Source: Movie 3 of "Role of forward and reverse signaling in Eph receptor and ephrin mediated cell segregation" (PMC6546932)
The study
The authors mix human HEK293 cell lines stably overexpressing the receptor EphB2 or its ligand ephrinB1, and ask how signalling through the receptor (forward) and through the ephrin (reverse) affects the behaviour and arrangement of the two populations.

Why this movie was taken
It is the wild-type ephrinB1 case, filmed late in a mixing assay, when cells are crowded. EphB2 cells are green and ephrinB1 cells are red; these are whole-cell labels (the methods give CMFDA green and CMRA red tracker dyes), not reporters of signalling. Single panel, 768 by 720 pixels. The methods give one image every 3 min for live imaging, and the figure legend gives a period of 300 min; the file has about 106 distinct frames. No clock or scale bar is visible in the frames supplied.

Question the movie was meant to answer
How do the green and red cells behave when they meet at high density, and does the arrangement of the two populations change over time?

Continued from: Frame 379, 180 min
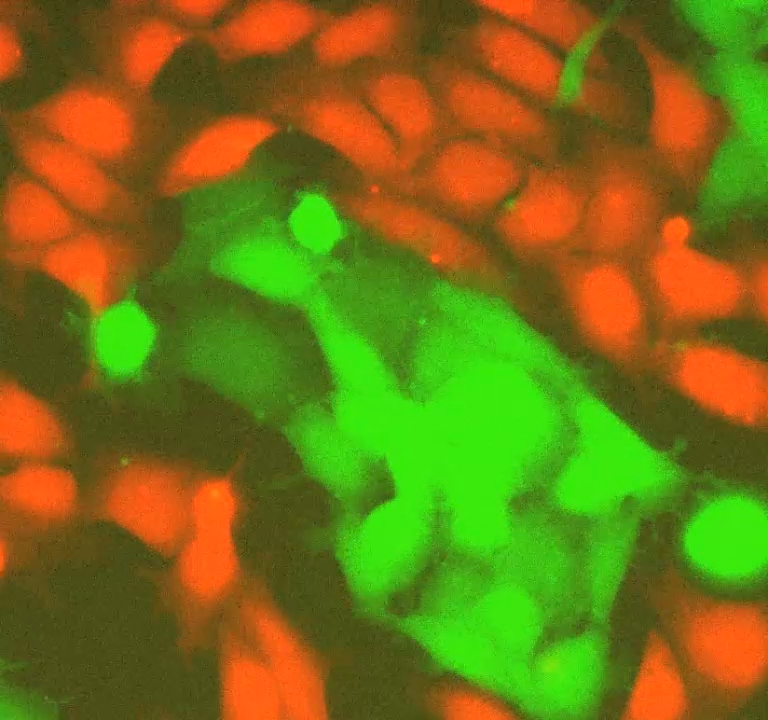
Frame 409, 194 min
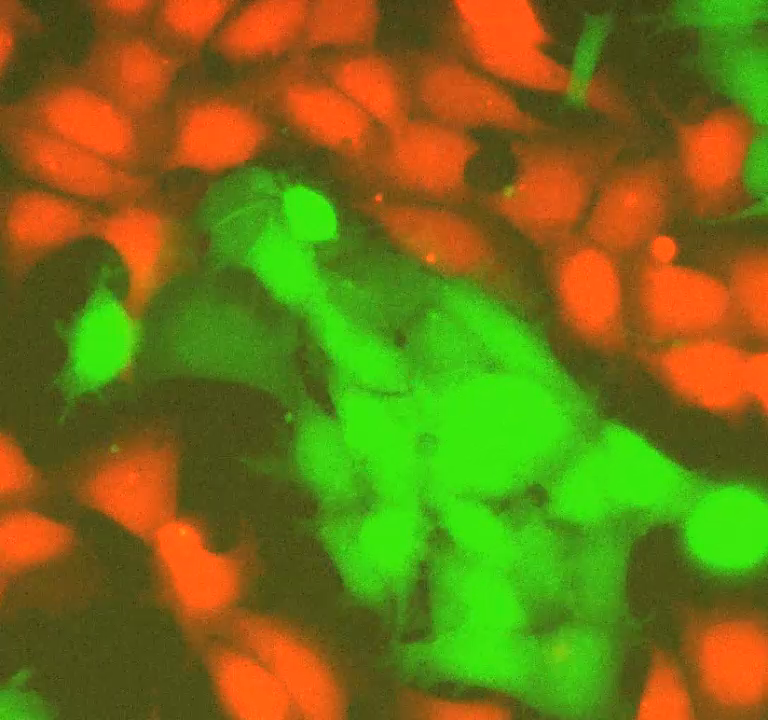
The bright, detached EphB2 cell stays against the ephrinB1 process instead of recoiling, so this contact does not trigger prompt collapse. It elongates along the process by 182 min, spreads a thin, ragged veil at its far end, then draws that veil into spikes by 192–194 min. Renewed protrusion without division makes mitotic entry unlikely; contraction better explains its earlier rounding. The ephrinB1 process slides down its flank, while the dim EphB2 sheet respreads toward both behind a smooth, concave edge under tension.

Above, the flattened ephrinB1 cell shortens and rounds away mainly after 185 min, as the upper dim EphB2 cell contracts into a dome. Both sides therefore withdraw, and neither forward nor reverse signalling can be singled out.

The corner cell closes on the separate round EphB2 cell and touches it by about 186–189 min. The round cell is probably the one that left this corner more than an hour and a half earlier, so this looks like like-cell contact being restored. Yet low in the island a cleft opens, crossed by thin fibres, so EphB2 cohesion is still being remodelled.

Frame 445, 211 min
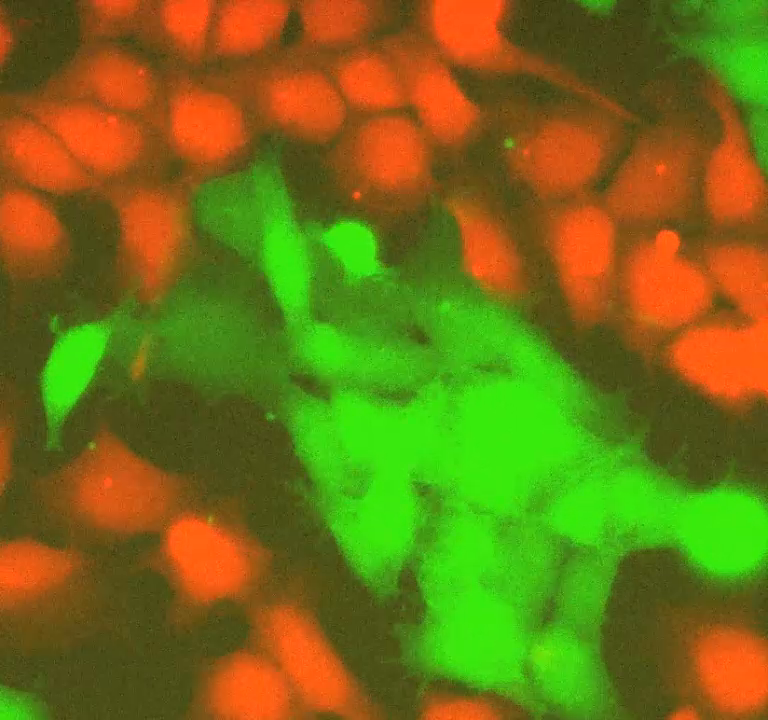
The EphB2 cells re-enter ephrinB1 territory at several points, while contacts that lasted many minutes fail. At the left, the bright EphB2 cell draws in most of its spikes, becomes a spindle and edges away. The ephrinB1 process beside it thins to a strand from about 200 min and ends as a short, apparently detached scrap. Faint EphB2 cytoplasm now nearly bridges the two like cells, so the process probably tore under tension.

Above the island, a dim EphB2 lobe seems to overlap a flattened ephrinB1 cell by 206 min; that cell then narrows and shifts away. Contact-triggered reverse signalling could contribute, but so could contraction or displacement. The isolated EphB2 wedge retracts from its ephrinB1 neighbour between 203 and 206 min.

At the upper left, the small EphB2 cell detaches from its elongated EphB2 neighbour, which extends toward ephrinB1 cells. The bridge to the round EphB2 cell thickens, supporting like-cell adhesion; that cell has not divided.

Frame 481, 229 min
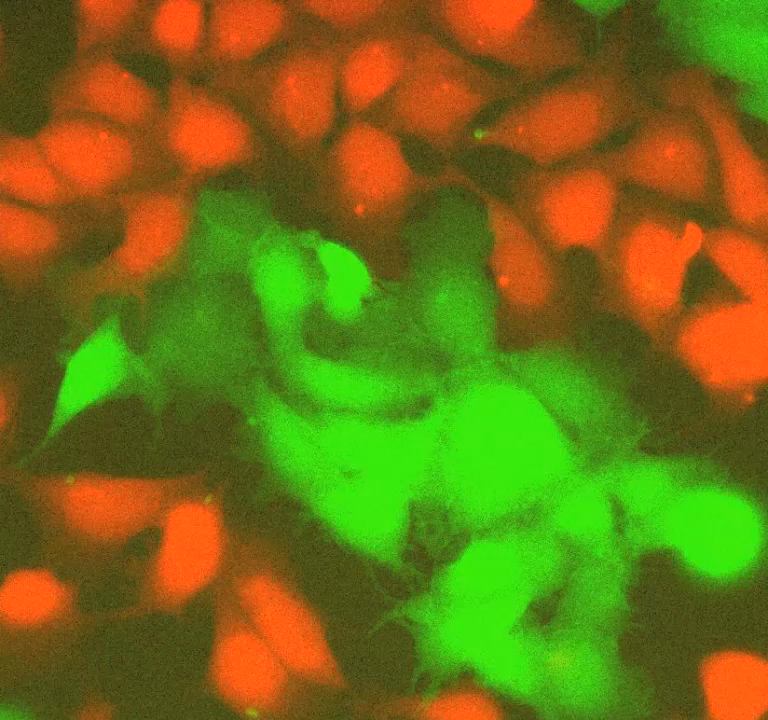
The EphB2 cells remake contacts with one another at the upper left while a dim one pushes deeper among the ephrinB1 cells. The bright, spindle-shaped cell stretches a thin tail close to an ephrinB1 cell by 220 min, without clear contact or recoil, then spreads a ragged fringe into the dim EphB2 sheet from 226 min. The ephrinB1 cell pulls its peaked margin into a nearly straight edge, suggesting tension between anchored ends.

At the island's top, the dim lobe becomes a broad column as thicker cytoplasm moves into it, so this is probably cell-body advance and not just a thin protrusion. Nearby, the elongated EphB2 cell withdraws its outward tip after 217 min, and the small EphB2 cell rejoins it.

Low in the island, an EphB2 cell extends a point, then retracts it by 226 min, leaving fine, probably retraction, fibres across a widened cleft. A distant ephrinB1 cell also rounds up, so contraction does not require visible EphB2 contact.

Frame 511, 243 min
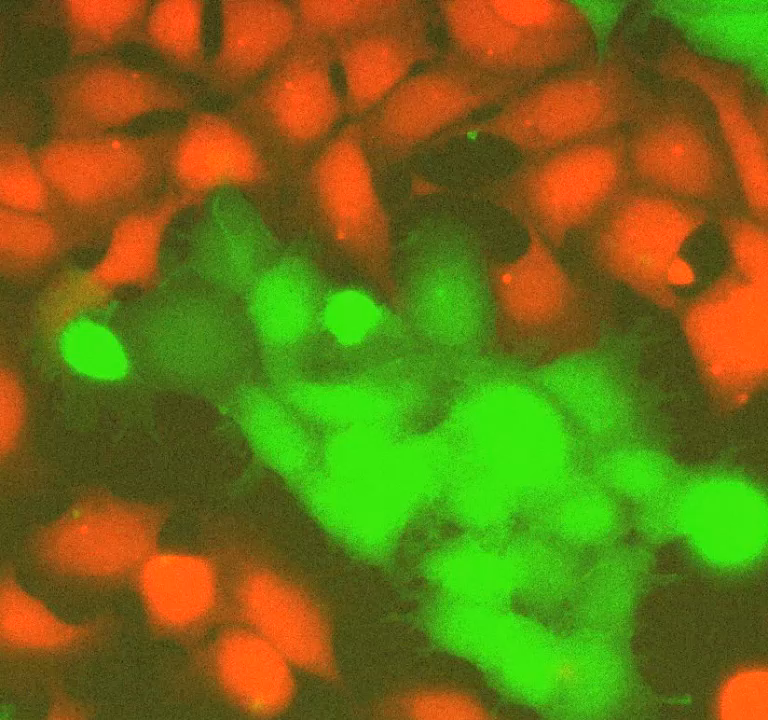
The EphB2 and ephrinB1 cells contract on one side of the left border while they overlap on the other. The bright EphB2 cell shortens its long tail until 236 min, loses it by 238 min and becomes a compact oval by 243 min, leaving faint, probably retraction, fibres. The ephrinB1 cell facing that tail gives up its taut edge and rounds away, so the space there widens. At the opposite pole, thin cytoplasm carrying both dyes spreads from about 234 min where an ephrinB1 cell meets the bright cell. The bright cell may therefore have rounded while touching ephrinB1, so forward signalling is possible, but contractility explains it as well because the overlap persists without recoil.

At the island's top, the dim EphB2 column shortens and gaps open around it as its ephrinB1 neighbour draws down, so that invasion partly reverses. Another ephrinB1 cell meanwhile tapers toward the island, and the upper-left dim EphB2 cell narrows to a point against an ephrinB1 cell, without visible recoil.

The small EphB2 cell rounds up and parts from its like neighbour after 240 min. Low in the island, the spiky margin smooths.

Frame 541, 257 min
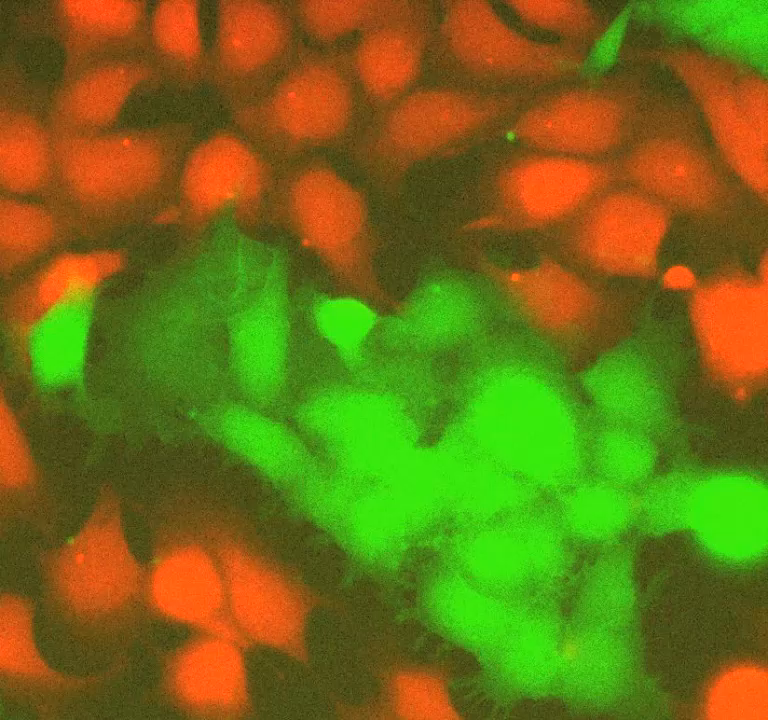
The bright EphB2 cell and an ephrinB1 cell at the left border move into close contact instead of repelling. The ephrinB1 cell's rear tail thins, breaks between 250 and 252 min and leaves a scrap. Its body then moves onto the zone where both dyes overlap, and by 257 min the two cells lie end to end, partly overlapping. Tail release under tension fits ordinary migration, here toward an EphB2 cell.

The dim EphB2 cells spread into the vacated space, and the cell beside them stretches along their sheet. Fine lines in the upper dim cell converge on its contact with an ephrinB1 cell, suggesting tension through a persistent adhesion.

At the island's top, the dim column retreats to a low mound and the gap above it grows, largely undoing that invasion. Beside it, an ephrinB1 cell advances instead: from about 250 min it begins to overlap the EphB2 margin at the upper right, so the border shifts both ways. The small EphB2 cell extends a foot toward its like neighbours after 252 min. The isolated EphB2 wedge shortens by 250 min, then re-elongates.

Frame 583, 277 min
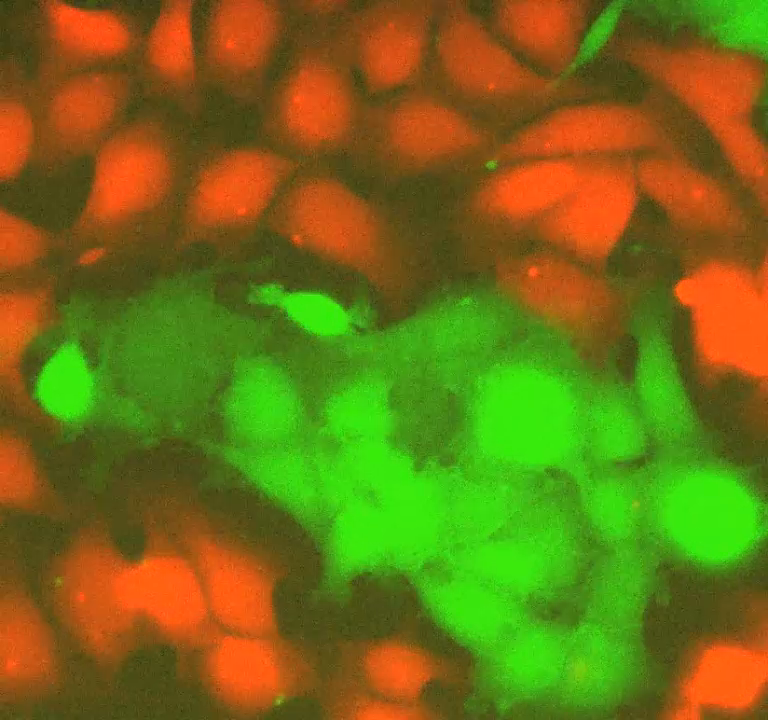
The bright EphB2 cell and its ephrinB1 partner at the left border come apart after their close contact. Their overlap resolves into a sharp boundary by 264 min; the EphB2 cell rounds by 267 min, the ephrinB1 cell draws away, and a dark gap separates them by 270 min. The cells had overlapped for roughly half an hour, so the release is quick but the contact was not brief. In sparse cultures of such HEK293 cells, EphB2–ephrinB1 contacts last 25 min on average and 84% end in collapse (PMC5550979). Repulsion is therefore a good reading, with forward signalling and actomyosin contraction likely, but both cells move, so reverse signalling may contribute. The EphB2 cell regrows a point by 274 min, so its rounding was transient.

The upper dim EphB2 cell also loses its peaked hold on an ephrinB1 cell by about 264 min. Its fine lines bow into an arc and then fade, suggesting tension was released, and both cells change shape as they part.

The small EphB2 cell becomes a spindle with ragged ends, while the neighbouring dim mound respreads into a broad, smooth sheet. At the upper right, by contrast, the ephrinB1 cell overlapping the EphB2 margin stays there without separating, and an EphB2 cell stretches a narrow spire along its far side. The isolated wedge elongates again, so repulsion clears individual contacts but not all.

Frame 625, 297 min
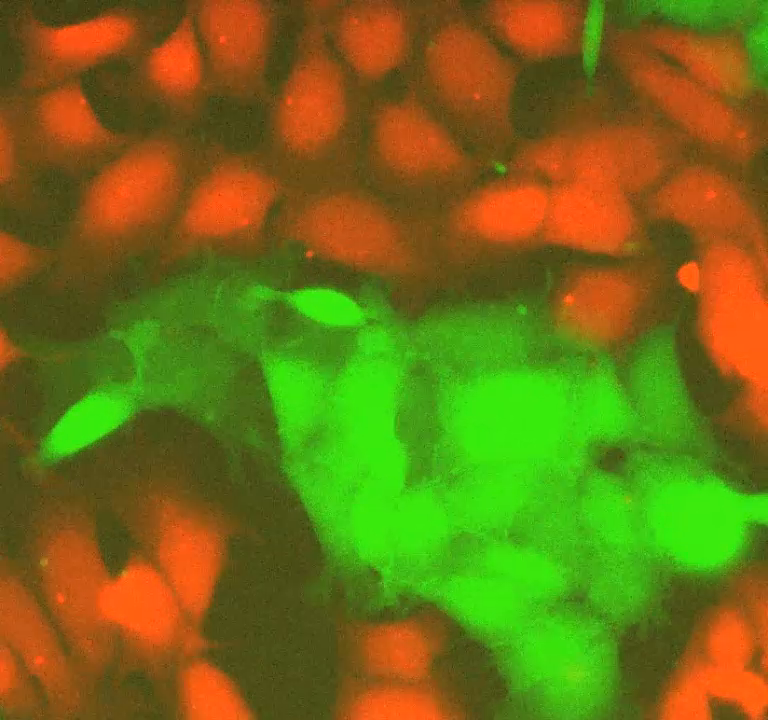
The EphB2 cells pull the island's left flank into a nearly straight, taut edge, while the ephrinB1 group facing it also draws in, widening the space between them. The dim EphB2 sheet retracts its lower skirt from about 287 min, and by 297 min a dark cleft splits it from the thicker like cells. Shared actomyosin tension fits this better than repulsion, since little heterotypic contact is visible there.

The bright EphB2 cell re-elongates toward a fine ephrinB1 strand, so its repulsion left no lasting block to probing. Elsewhere, the EphB2 spire at the upper right shortens into a broad lobe, and the isolated wedge withdraws its tip by 290 min as a gap opens beside it. The ephrinB1 cell beside that lobe still overlaps the EphB2 margin more than 40 min after it arrived, a heterotypic contact that has not ended in repulsion.

Over the movie, the populations stay segregated through repeated contact and withdrawal plus like-cell cohesion. The island's outline is now roughly a quarter shorter than at the start, but most of that shortening came by about 140 min and partly reversed, so compaction was real but not steady. These dyes cannot separate forward from reverse signalling.

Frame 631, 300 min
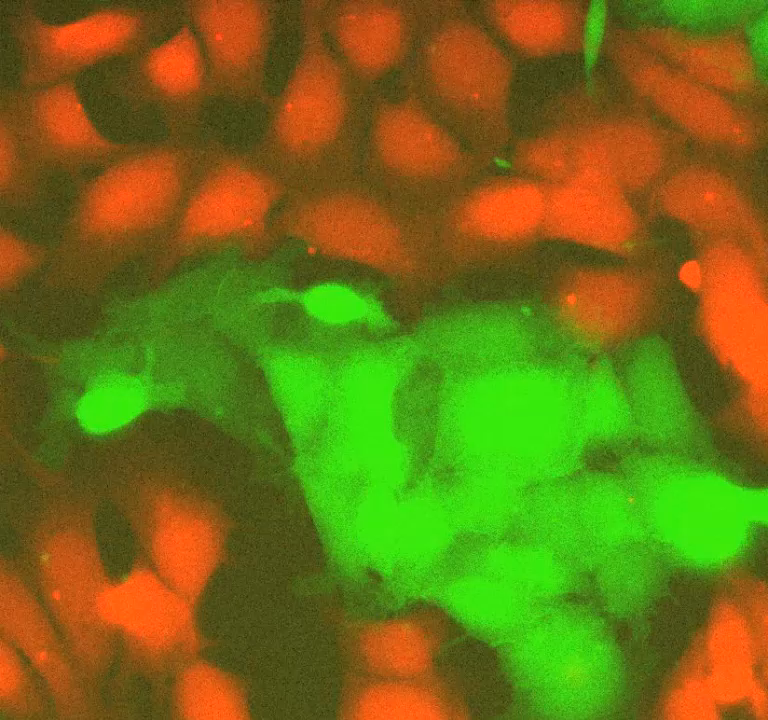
The bright EphB2 cell at the left border withdraws again from ephrinB1 territory. It loses the point that ended near the fine ephrinB1 strand, draws toward the dim EphB2 sheet and becomes a compact oval, leaving faint, thinly spread cytoplasm where its tip lay. Forward signalling driving actomyosin contraction fits, but a touch on the strand is uncertain and this cell has rounded before without clear contact. The change falls within one recorded step, so its order and true speed cannot be read.

The small EphB2 cell also shortens and fans out a ragged fringe toward its like neighbours. The dim sheet's lower edge reaches the thicker cells' flank again, partly bridging the cleft, and a hole near the corner cell narrows, so like-cell contacts are being restored. Facing the island, ephrinB1 cells shorten and lose a fibrous link with one another, which points to general contractility.

The movie ends with segregation maintained by continuing local turnover, not a fixed border.

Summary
EphB2 and ephrinB1 cells stay largely segregated because like cells cohere while contacts across the border form, pull and often fail. EphrinB1 binding is known to trigger EphB2 forward signalling, which can drive actomyosin contraction; reverse signalling may also move the ephrinB1 cell. The EphB2 island is already present at 0 min. Early contacts break by 17 min, and the small EphB2 cell withdraws after probing around 34, 74 and 111 min. The island contracts by about 140 min, then respreads by 160 min. A dim EphB2 cell advances among ephrinB1 cells by 229 min and retreats by 257 min. At the left border, a bright EphB2 cell and an ephrinB1 cell overlap from about 234 min and part by 270 min. Other contacts persist: an ephrinB1 cell overlaps the upper-right margin from about 250 min to the end. Like cells also part and rejoin: the corner cell leaves the island by 74 min, and a round cell, probably the same one, is touched again by about 189 min. Contractility, crowding and one division (129–131 min) also shape the border.

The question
The movie answers this partly. At high density, EphB2 and ephrinB1 cells repeatedly touch and often withdraw, most clearly at 264–270 min, but some stay apposed or overlapped for half an hour or more. Local arrangement changes continually, yet segregation persists. The island does become more compact: its outline ends roughly a quarter shorter, although most shortening came by 140 min and partly reversed. The border is therefore remodelled rather than steadily sharpened. EphB2 clusters of such HEK293 cells are known to compact after segregating, and clusters with kinase-inactive EphB2 do not, although they still segregate (PMC5550979). Compaction here fits forward signalling, but the dyes cannot show it. In the companion movie with mutant ephrinB1 the populations are more intermingled: EphB2 area lies typically under one cell width from ephrinB1, against one and a half to nearly two here. That is one field each, so it suggests, but does not prove, a role for ephrinB1. Because sorting preceded filming, the movie shows maintenance, not how segregation arose.

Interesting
1. Heterotypic contacts meet very different fates. Some probes retract within minutes (34, 111 min); the bright EphB2 cell holds ephrinB1 for about half an hour twice (from 174 and 234 min); the upper-right overlap lasts about 50 min. Local receptor clustering, substrate adhesion or one cell lying over another could explain this. Confidence is high for the spread of durations, low for the cause. Test: track many contacts with tagged EphB2 and a forward-signalling sensor.

2. Contacts or tails leave scraps (141, 211, 252 min), and both dyes overlap at 234–257 min. Tearing, trans-endocytosis (needed for EphB2–ephrinB1 repulsion in another cell line, PMC5836524) or simple stacking are possible. Scraps are fairly certain; transfer is not. Test: confocal stacks with differently tagged receptor and ligand, comparing endocytosis-deficient mutants.

3. An isolated EphB2 cell persists among ephrinB1 cells, alternating between wedge and spindle (74, 146, 300 min). Crowding may trap it, or its responsiveness may be low. Persistence is fairly certain to about 206 min; it then slips almost out of the field for some 20 min, so its later identity is only probable. Test: vary density and compare isolated EphB2 cells carrying wild-type or kinase-dead receptor.

